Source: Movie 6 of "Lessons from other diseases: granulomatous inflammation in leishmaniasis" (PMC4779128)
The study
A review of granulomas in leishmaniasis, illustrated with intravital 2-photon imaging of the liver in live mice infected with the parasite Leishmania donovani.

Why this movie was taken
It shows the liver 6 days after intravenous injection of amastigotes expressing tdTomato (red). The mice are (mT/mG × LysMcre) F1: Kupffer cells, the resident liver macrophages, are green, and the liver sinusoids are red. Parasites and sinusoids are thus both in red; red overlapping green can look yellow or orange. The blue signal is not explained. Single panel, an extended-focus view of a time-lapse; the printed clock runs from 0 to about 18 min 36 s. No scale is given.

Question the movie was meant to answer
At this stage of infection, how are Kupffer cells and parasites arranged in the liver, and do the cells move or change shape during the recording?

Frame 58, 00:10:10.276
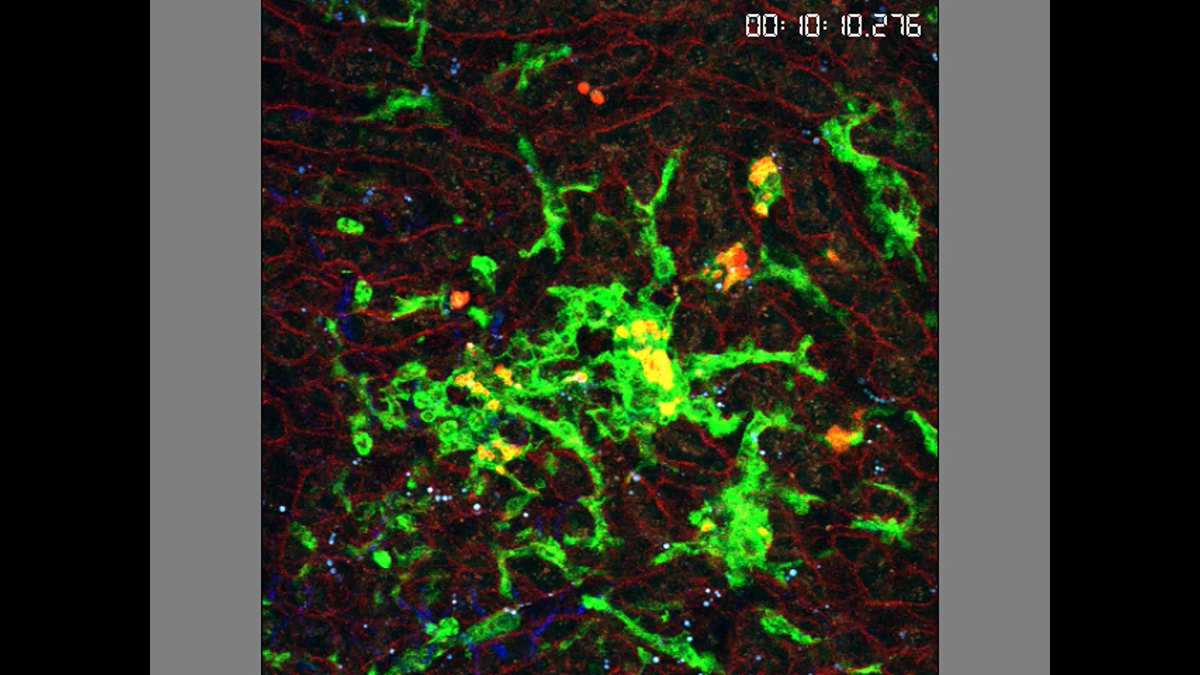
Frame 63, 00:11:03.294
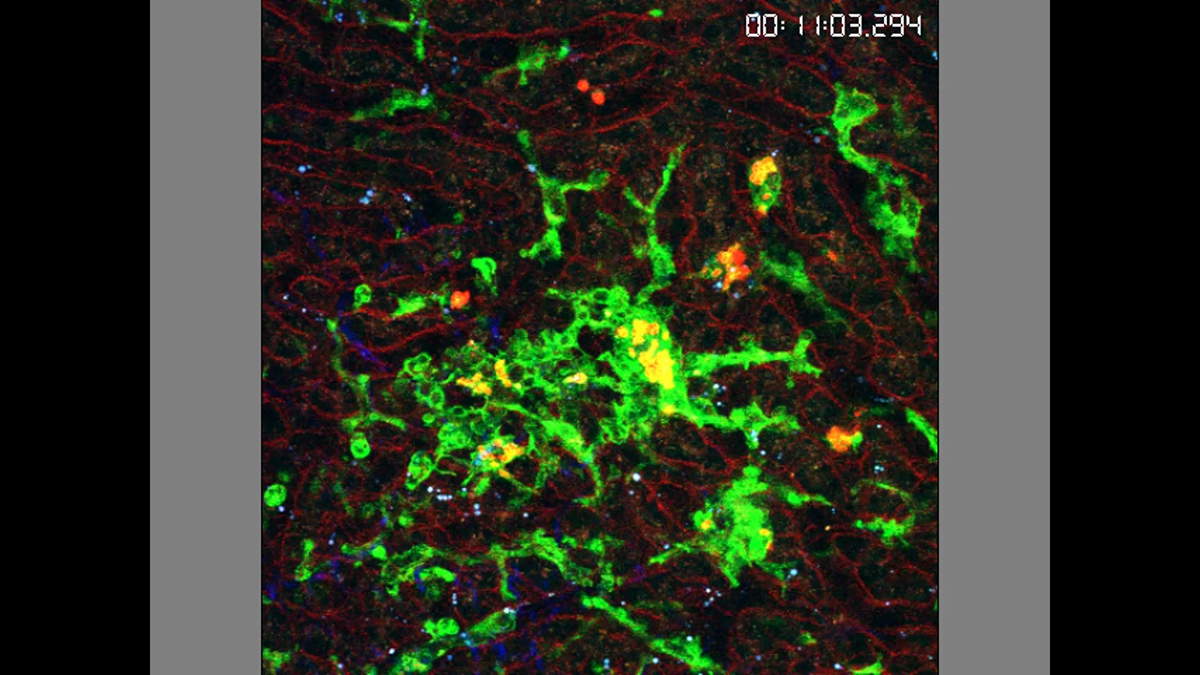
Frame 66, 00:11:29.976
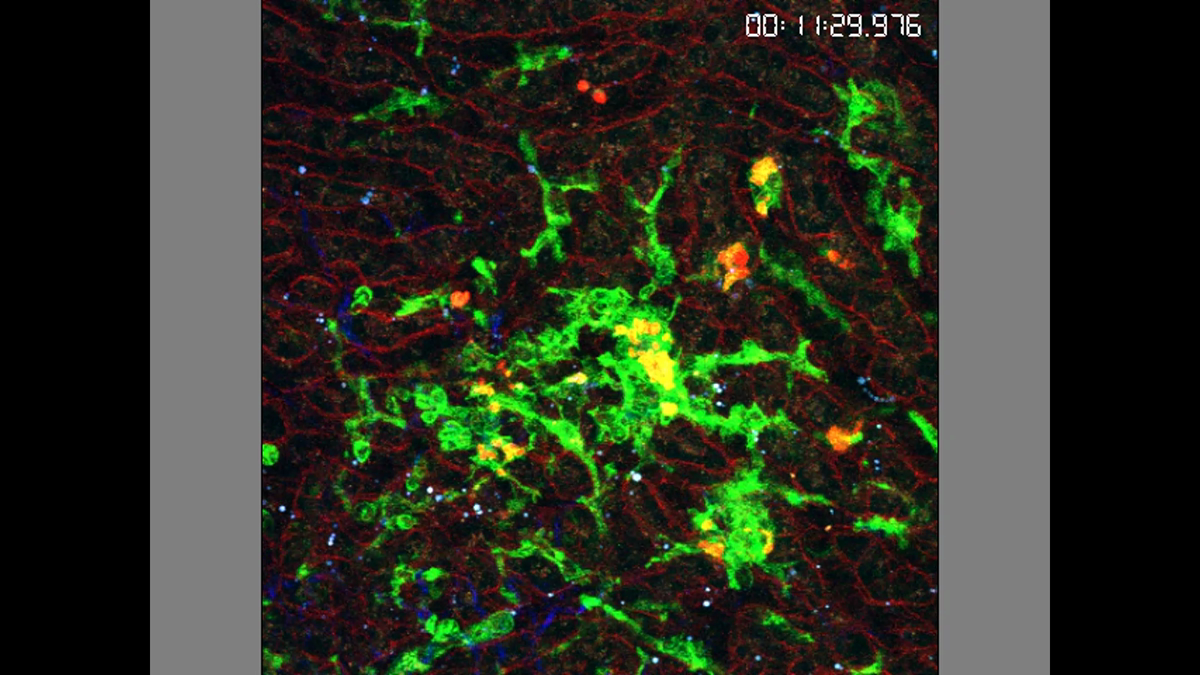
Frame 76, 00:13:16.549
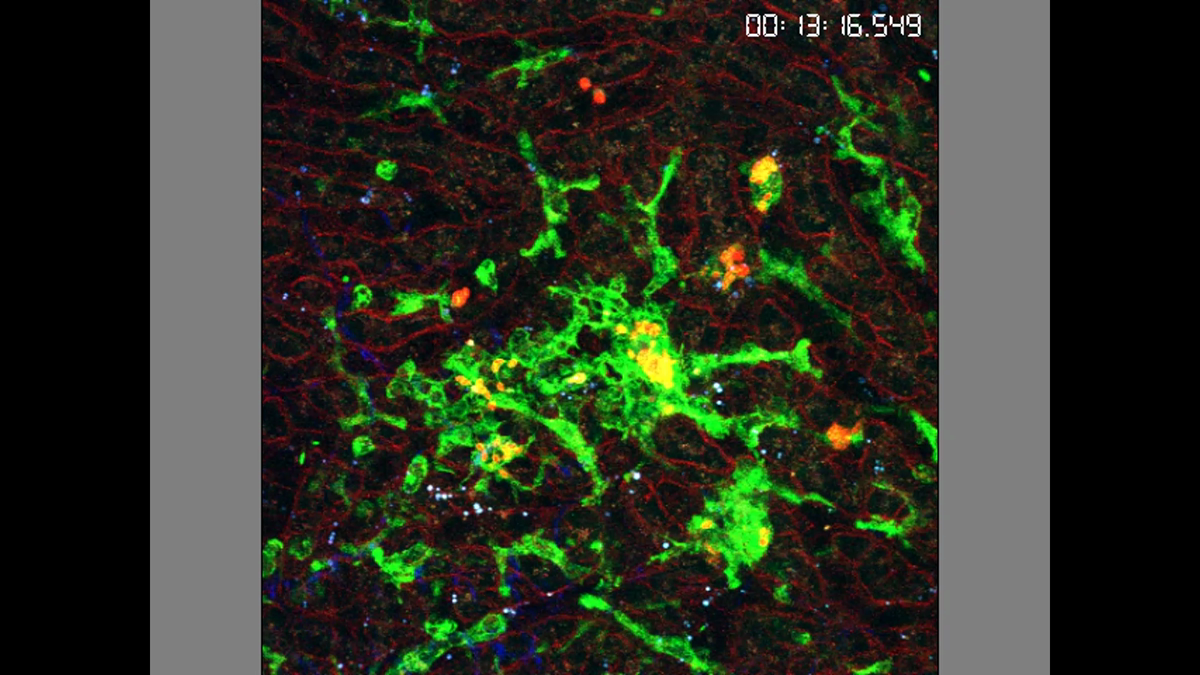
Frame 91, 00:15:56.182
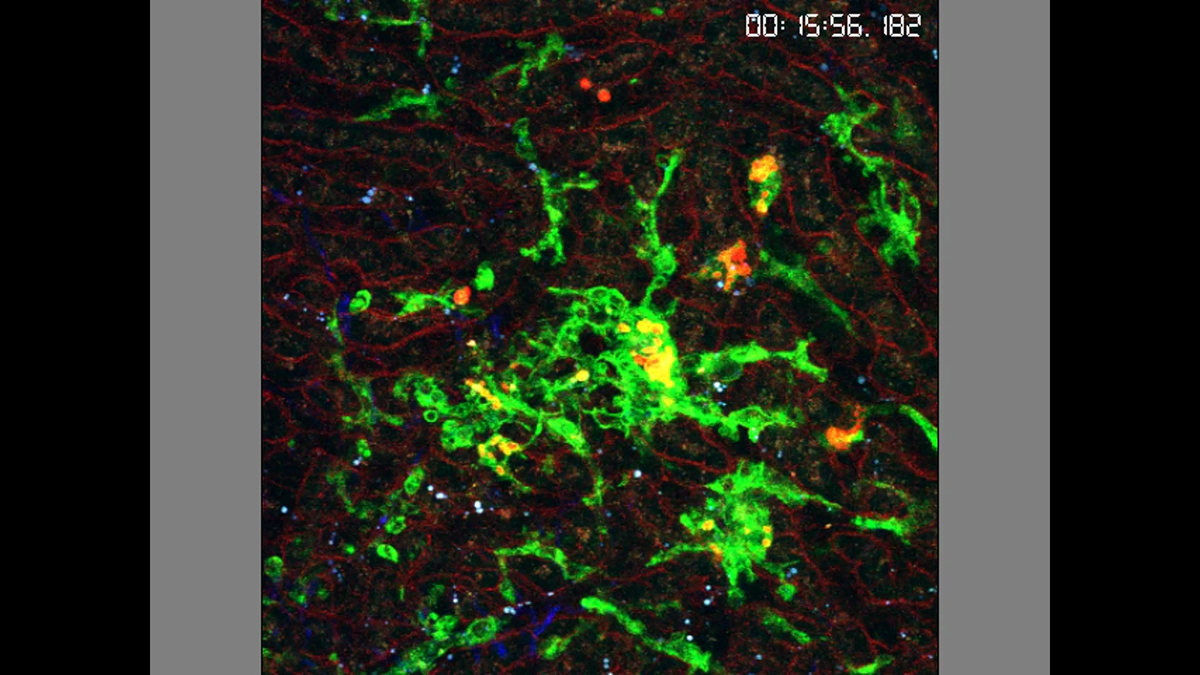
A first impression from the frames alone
A honeycomb of membrane-outlined compartments forms, then flattens into an arch with a long thin process. Seen: round, dark-centred GFP outlines multiply from about 9:17 to 11:03, are clearest at 12:49, and flatten by 14:36. At 15:29 to 16:49 a thin process projects from the same edge. The outlines look similar in size to the ringed GFP-positive cells beside the granuloma. Established: membrane GFP outlines a cell and leaves its interior dark, while unrecombined cells in mT/mG mice carry membrane tdTomato. Inference: the compartments may be a transient group of packed GFP-positive myeloid cells rather than unlabelled lymphocytes, which should have some tdTomato outline. They could also be large vacuoles in one macrophage, or pores in its sheet.

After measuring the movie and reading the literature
Honeycomb gets clearer, but not shown to form
In one day-6 liver granuloma the upper edge looks like a honeycomb of green-walled, dark-centred compartments for a few minutes, but the total number of compartments does not measurably rise, and the recording cannot tell packed cells from bubbles or folds in one large macrophage.

First, what cannot be tested: no single planes, nuclear dye or lineage marker come with this movie, so the identity of the compartments stays open.

The honeycomb is real in 1 aggregate of 1 movie. In frames 75-82 dark lumens separated by thin GFP walls are plain. Its formation is not supported by counts. A detector that demands a complete bright ring finds 5.3 compartments per time point before frame 55 and 5.8 in frames 55-85 (p 0.35), and the largest dark compartment is tracked from frame 2 to 92. Compartments with truly dark lumens do tend upward, from 1.4 to 2.5, with 7 at frame 80, and the rise is largest here among 84 windows; but the threshold was chosen after looking and the result is borderline (p 0.058). Clearer is a safer word than more numerous. Five tracks from this period last 6-8 time points, while 36 of 76 tracks overall are single detections.

The flattening is overstated: frame 85 still gives six compartments. The thin process is not a late outgrowth by eye; its tip is there from the start.

Arch and process flicker together, and almost vanish at frame 100 before returning at 102. Same-row tissue at left and right dips too, which suggests a sampling problem such as depth motion, but a Y-shaped cell in the same rows and the red sinusoids there do not (0.98 and 0.97 of neighbours). The cause is untested. Clear compartments do not track the dips (p 0.32).

What are they? Compartments measure 14 px, lumens of free round GFP cells 12 px, and wall colour matches other GFP cells, which speaks weakly against tdTomato-outlined lymphocytes. Packed GFP-positive myeloid cells are my first choice at 0.45. Against this, only 44 of 206 free-cell detections show a lumen, and the late spindle did not segment as a separate, cell-sized object. Vacuoles in one large or fused Kupffer cell, and folds of its lamellae, remain strong rivals; both other day-6 movies show dark-lumened green structures, and none of the 3 movies viewed shows the transient event.

The paper does not describe the structure in its text or Fig. 1. The nearest opened paper, PMC4180915, already reports constantly moving Kupffer lamellipodia and mobile GFP-positive leukocytes in the same mice. What is left is one attractive but ambiguous view of a granuloma edge.

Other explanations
1. Large vacuoles in one Kupffer cell or a fused cell: 0.28. For: single walls; about 4 um if the field is a 40x view at zoom 1 (scale inferred); a Movie 5 Kupffer cell with large dark compartments, a Movie 4 cell with stacked lumens; the spindle stays joined to the aggregate; the paper proposes fusion. Against: five tracks move and end separately rather than as one cell, weak.
2. Pores or folds of lamellae, or membranes at different depths superposed, as the main cause: 0.22. For: 36 of 76 tracks are single time points; Kupffer lamellipodia are known to extend and retract; shared dips. Against: five tracks of 6-8 time points.
3. Unlabelled lymphocytes held in Kupffer membrane: 0.05. Against: no extra red on walls, a weak test because of bleed-through and dim tdTomato.
4. Compression, duplicates or bleaching alone: below 0.05; duplicates excluded, outlines persist across independent time points.
Depth or breathing motion as a contributor to flicker: for, same-row dips at left and right; against, the Y-cell and red rows do not dip, and clear-compartment count does not track the dips (rank r -0.25, p 0.32).

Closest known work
Nearest, opened: PMC4180915. Same mouse cross and method (20-35 um stacks, 2 um steps, every 15-30 s); reports Kupffer lamellipodia that constantly extend and retract, and moving GFP-positive monocytes/neutrophils. Differs: naive mice and first 2 h of infection in the passages read. Left as new: only the appearance of such membranes as a honeycomb in one day-6 aggregate.
Opened: PMC2837408, L. donovani granulomas as dynamic, T cells tracked; no GFP-membrane compartments in the passages found. PMC11961706, early granulomas are clusters of several Kupffer cells; L. infantum, days 19-72, no minute-scale compartments.
Not opened (abstract): PMC4675895, membrane ruffles on multinucleated giant cells in vitro.

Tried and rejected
Simple threshold-hole counts showed no rise but accepted texture in bright tissue. Smooth red-pattern decline (to 0.82 of start) shows no focus event at the honeycomb time. Row-wise lateral shift: none above 1 px at the dip frames. My first idea, that depth motion explains the flicker, is not established: same-row controls disagree. My idea that the top compartment ends as a separate cell failed the segmentation check. Searches for Kupffer cell fusion, swarming and cell-in-cell found no match.

